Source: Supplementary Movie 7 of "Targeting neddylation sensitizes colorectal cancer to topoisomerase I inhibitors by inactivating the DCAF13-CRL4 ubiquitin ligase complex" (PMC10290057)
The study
The authors work with human colorectal cancer cells and drugs that trap topoisomerase I (TOP1), a nuclear enzyme that cuts and reseals one DNA strand, on DNA. They ask whether neddylation (attachment of the small protein NEDD8) and the ubiquitin-proteasome system affect what happens to trapped TOP1.

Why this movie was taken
It is one of eight films of live cells given different drug combinations, including a vehicle (DMSO) control and SN38 alone. Here the cells received SN38 (TOP1 inhibitor) for 2 h together with pevonedistat (blocks neddylation) and bortezomib (blocks the proteasome), the inhibitors being started before SN38. The cells are HCT116 (the movie legend also mentions U2OS, apparently by mistake). The single yellow-green channel shows TOP1-HaloTag, imaged for single-molecule tracking with inclined laser illumination; the colour is a display choice. One panel, 500 frames, about 20 ms apart; the printed clock runs from 0.00 to 9.98 s. No scale bar is visible.

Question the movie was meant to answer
How many TOP1 molecules are seen, and how do they move, under this drug combination?

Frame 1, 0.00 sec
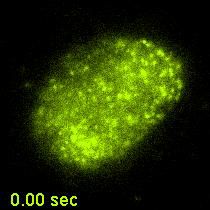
The system is TOP1 inside the nucleus of a living HCT116 cell. TOP1 relieves the supercoiling that transcription and replication generate: it nicks one strand, stays covalently attached to the DNA end while the helix swivels, then reseals and leaves, so normally most molecules alternate between diffusing and brief binding. SN38 slips into the cut site and blocks resealing, holding the enzyme on DNA. From other work, cells can clear such trapped complexes by ubiquitin-dependent degradation in the proteasome, and cullin ubiquitin ligases need NEDD8 to be active. With pevonedistat and bortezomib blocking both steps, the movie probes how much TOP1 remains and whether it stays put.

After 2 h of drug, this nucleus still holds abundant tagged TOP1, its signal filling the oval nucleus and almost absent outside. Discrete puncta, numerous near one pole, sit on a diffuse haze; they are candidates for slow or DNA-bound molecules, while the haze probably mixes fast-diffusing and out-of-focus TOP1. A broad dense patch near the opposite pole could be a TOP1-rich nucleolus, though uneven illumination could contribute. Molecules overlap too much here to count, and one frame cannot separate trapped from mobile TOP1; persistence of puncta across frames will be the test.

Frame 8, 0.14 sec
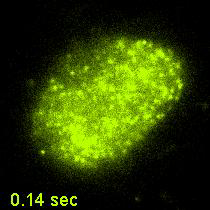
Part of the TOP1 population is holding its position on the scale of a tenth of a second, as expected for enzyme attached to chromatin. Isolated puncta along the dimmer flank of the nucleus, and several at the rim of the puncta-rich pole, stay within about a spot's width throughout. A freely diffusing nuclear protein would typically travel roughly a micrometre in this time and blur, so these sites are probably bound TOP1. SN38 trapping is one explanation, but ordinary binding during catalysis could also last this long, so longer persistence is needed to tell them apart.

The nuclear signal also rises by about a fifth, most obviously in the interior, while the dense patch stays in place. Synthesis or blocked degradation cannot add TOP1 this quickly; a change in dye emission or illumination is likelier, so brightness here is not a molecule count. Outside the nucleus, some spots flash for only a frame, as free dye or mobile tagged protein might, whereas a faint spot beside the dim flank is present throughout and is more likely slow, perhaps a dye-loaded vesicle.

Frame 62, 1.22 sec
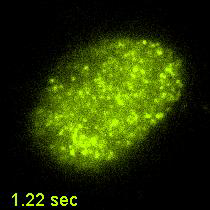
A subset of TOP1 stays at fixed sites for about a second, which strengthens the case for chromatin attachment. A pair of puncta on the rim of the nucleus, below the puncta-rich pole, holds its place throughout, as do puncta at that pole's edge and a small group on the dim flank. Another flank punctum disappears at about 0.3 s, and a different one appears about 0.8 s, more than a spot's width away, and stays. The second is therefore probably another molecule binding or becoming fluorescent, not the first returning. Each site may hold several molecules. SN38 trapping fits this stability, but ordinary binding is not excluded.

Meanwhile the nuclear haze falls steadily after about 0.3 s, by nearly a fifth, and bound puncta emerge from it. Proteasomal loss would be far too slow, and is inhibited here; photobleaching or dye dark states are the likely cause, so the fall does not report TOP1 leaving DNA. The dense patch also thins into clustered puncta but stays put and fades in step with the rest of the nucleus, consistent with a region rich in TOP1, still possibly a nucleolus.

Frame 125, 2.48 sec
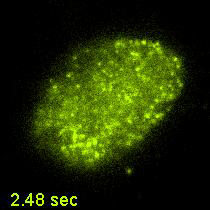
TOP1 is now behaving as at least two populations: some holds fixed sites for more than two seconds, while much of the interior signal keeps rearranging. The paired puncta on the rim below the puncta-rich pole are still in place, as are a punctum on that pole's edge and one on the dim flank. Staying within about a spot's width this long argues for attachment to slowly moving chromatin, as SN38-trapped complexes should show, although stable non-covalent binding would look similar. At the tip of the puncta-rich pole a new punctum appears abruptly at about 1.4 s and then keeps its place to the end, as expected if one TOP1 molecule is captured there or its dye switches on.

Interior puncta and small clusters come and go. Exchange on DNA, movement through the focal plane and dye blinking could all contribute, so their disappearance is not evidence of release or resealing. Puncta stand out along the nuclear edge, perhaps partly because there is less overlying haze there.

The haze falls by a further 15% or so, and the dense patch separates into puncta while remaining about 1.6 times as bright as the rest of the nucleus. A bright spot just outside the nucleus may be free dye or cytoplasmic tagged protein.

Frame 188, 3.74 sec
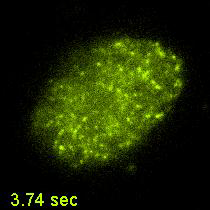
The longest-held TOP1 sites have now lasted more than three and a half seconds: both puncta of the rim pair below the puncta-rich pole remain in place without lasting loss of brightness, which supports attachment to chromatin. Other sites switch in single abrupt steps, as expected where only one or a few fluorescent TOP1 molecules sit. The tip punctum vanishes at about 2.5 s, and one appears at almost the same place at about 3.1 s. Dye blinking, refocusing, or a second TOP1 molecule binding the same chromatin would look alike. The flank punctum followed earlier goes at about 2.7 s without returning, and a short row of puncta on that flank appears only briefly, from either short binding or blinking.

The dense patch thins into sparser puncta and late in the interval fades somewhat faster than the rest of the nucleus, with no bright front spreading from it. Bleaching of a crowded, mostly bound population probably explains this better than mass release of TOP1, although exchange could contribute. The nucleolus reading looks less secure, because in other cells camptothecin-type drugs move TOP1 out of nucleoli.

The spot outside the nucleus lingers nearby while going in and out of focus, so it is probably a dye-loaded vesicle or aggregate rather than free dye.

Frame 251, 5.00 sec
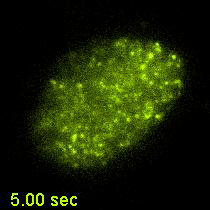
Trapping, if it is occurring, still allows local change in visible TOP1: chromatin-attached sites persist while further fluorescent molecules appear around them. Both rim puncta have now held for about five seconds. Within roughly a quarter of a second a small cluster appears beside the inner one, on its nuclear side, and lasts with fluctuations to the end of the interval. Its appearance beside a stable site needs dye reactivation, refocusing or TOP1 arriving from the mobile pool. Several neighbouring TOP1 molecules on one active chromatin domain would fit, but is a guess.

The punctum at the puncta-rich tip also stays put, while a bright site inside that pole emerges and persists for over half a second. On the dim flank, a punctum becomes visible again near the edge by about 4.8 s.

The formerly dense patch briefly regains clustered puncta before becoming sparser, but keeps about 1.4 times the brightness of the rest of the nucleus. With overall haze nearly unchanged, nothing indicates wholesale release or loss of TOP1.

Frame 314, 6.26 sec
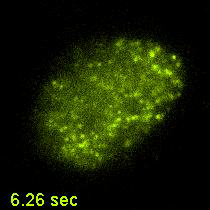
TOP1 is now visible along a chain of neighbouring chromatin sites, and these hold their places while their brightness changes. The outer punctum of the rim pair has lasted more than six seconds, and the tip punctum also remains. From the pair, a row of puncta runs into the nucleus. Its inner end brightens within about 0.4 s as a cluster that then stays for the rest of the interval. Because the cluster arises in place, arrival of TOP1 from the mobile pool, refocusing or dye reactivation would fit better than sliding along DNA. The row partly borders a dimmer region, so it might follow chromatin around a TOP1-poor compartment such as a nucleolus, but no marker tests this.

Two sites on the dim flank persist throughout, whereas several inside the puncta-rich pole fade and others appear. The patch near the opposite pole again gathers bright puncta, further evidence against one-way loss. Such long residence is compatible with SN38 trapping, but does not show what the blocked neddylation and proteasome contribute.

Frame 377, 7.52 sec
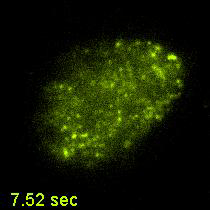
Chromatin-attached TOP1 keeps turning over locally, with one neighbourhood gaining visible molecules while another loses them. At the puncta-rich tip, a second punctum appears beside the long-lived one within about 0.4 s. The two then form a short bright bar that lasts to the end of the interval. Because the neighbour arises in place, TOP1 binding from the mobile pool, refocusing or dye reactivation fits better than one molecule moving.

Over the same second, the chain running inward from the rim fades in place, leaving weak sites and a punctum near its inner end; the rim site dims but stays. Opposite changes within one nucleus argue against a global illumination shift, though bleaching, blinking and release remain indistinguishable. The chain's loss weakens my suggestion that it outlined a compartment.

One dim-flank site persists while its outer neighbour disappears, and a new inner one holds for about a second. Near the opposite pole, a few bright puncta stand out late. Long residence therefore still fits trapping, at only some sites.

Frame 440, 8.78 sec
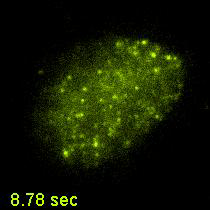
TOP1 becomes visible at new sites in the nuclear interior while some long-held sites persist and one is lost. A short doublet midway along the nucleus brightens abruptly at about 8.0 s, one half having been faintly visible before, and separate puncta nearby by about 8.4 s; these hold their places to the end, so they last at least 0.4 to 0.7 s. A cluster arising nearby rearranges and is gone within a similar time. Each site becomes visible in place, which suggests capture from the mobile pool, although refocusing or dye reactivation could look the same. The shorter stays could be ordinary catalytic binding, or trapped enzyme whose dye bleached or blinked.

The inner punctum of the rim pair, held since the start, fades in place between about 8.3 and 8.5 s; its outer partner is dimmer but still present. Loss without displacement fits bleaching or release equally well. At the puncta-rich tip, the bar resolves into two puncta, the newer one now stronger, supporting neighbouring binding sites rather than one moving molecule. Near the opposite pole, one bright punctum holds for the whole 1.3 s while its neighbours fade and others appear, so stable attachment is not confined to one region. Outside the nucleus, a faint spot wanders locally, probably a dye-loaded vesicle or aggregate.

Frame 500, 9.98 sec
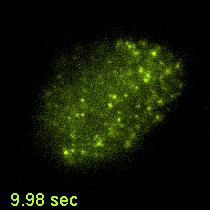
TOP1 ends the recording with chromatin-attached molecules still exchanging or blinking at some sites. At the puncta-rich tip, both neighbouring puncta vanish within about 0.1 s of each other near 9.5 s, first the newer, brighter one and then the long-held one, without visible displacement. Bleaching or release of each would make that timing a coincidence; a small shift of their shared chromatin out of focus would explain both, but is a guess. Within that pole, a compact cluster becomes bright by about 9.7 s and is still there at the end, and a dim central site brightens abruptly at about 9.6 s and also holds. A bright central cluster at 9.2 s has largely gone by 9.4 s, while its neighbouring punctum holds all along, so brief and stable behaviour occur side by side.

The doublet I grouped with the newer sites has now held for about 1.9 s, so it belongs with the stable ones. The outer rim site is also visible at the end, roughly 10 s in all with fluctuating brightness, and the bright site near the opposite pole persists.

Abundant TOP1 with many long-held sites fits SN38 trapping with clearance blocked. One cell cannot attribute it to pevonedistat and bortezomib.

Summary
TOP1 relaxes supercoiled DNA by cutting one strand, letting the helix swivel and resealing it. SN38 blocks resealing and holds the enzyme on DNA. Other work shows that trapped TOP1 can be ubiquitinated and degraded by the proteasome; here pevonedistat and bortezomib should block that clearance. At 0.00 s, TOP1 fills the nucleus as overlapping puncta over haze, with a dense patch near one pole. The signal peaks at about 0.2 s, then falls by roughly two thirds over the film; seconds are too short for meaningful degradation, so bleaching or dye dark states probably explain most of this. By 1.22 s fixed sites stand out, and by 5.00 s the patch is scattered puncta. A site on the nuclear rim stays visible with fluctuating brightness for the full 10 s, as expected for chromatin-attached TOP1, while its inner neighbour is lost in place at about 8.4 s. Other sites appear and vanish in place: two puncta form a bar at the puncta-rich tip by 7.52 s and both vanish near 9.5 s, while a site near the opposite pole persists from about 7.4 s to the end.

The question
Partly answered. TOP1 is abundant: puncta are too crowded to count at 0.00 s, and by 9.98 s roughly 40 are resolvable. That is not a molecule count, because the labelled fraction is unknown, sites may hold several molecules, and dye bleaches and blinks. Many visible sites barely move: the rim site stays within about a spot's width for 10 s, consistent with bound, possibly trapped TOP1. Others last under a second. Among puncta followed for at least 0.2 s, roughly a quarter to a third remain for a second or more, against about a tenth in the paper's DMSO film, where puncta rearrange much faster. The SN38-alone film is similar to this one, at about a quarter. Longer residence therefore goes with SN38, while no clear extra effect of the two inhibitors on residence is seen, with one cell per film. In other cells, camptothecin immobilised most TOP1 and lowered its level, and bortezomib prevented the loss (PMC8373905). Whether the inhibitors raise TOP1 number here needs many cells and equal labelling. The haze probably includes fast molecules, whose speed and share are not measured.

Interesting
First, visible TOP1 reappears at or beside the same place: the tip punctum vanishes at about 2.5 s and returns at 3.1 s, and a cluster arises beside the rim pair at about 3.9 s. TOP1 may repeatedly bind active chromatin; blinking or refocusing is equally possible, so confidence is low. Two-colour sparse HaloTag labelling, with a histone-Halo blinking control, would test it.

Second, the dense patch at 0.00 s resolves into puncta by 5.00 s without spreading, yet stays about 1.3 to 1.7 times as bright as the rest of the nucleus throughout. It may be a region of crowded, mostly bound TOP1, nucleolar or not; an adjacent area stays 10 to 20% dimmer than its surroundings and could equally be a TOP1-poor nucleolus. Confidence in both identities is low, because illumination is uneven. A nucleolar marker and photobleaching recovery would help.

Third, the very longest-lived sites tend to lie near the nuclear edge: six of ten followed for over 5 s sit in the outer third of its area, though sites lasting over 2 s show no clear excess there. Chromatin near the lamina may move less or hold TOP1 longer. Thinner haze there could also favour detection, so confidence is low. Mapping residence times against a lamin marker, with and without SN38, would test it.

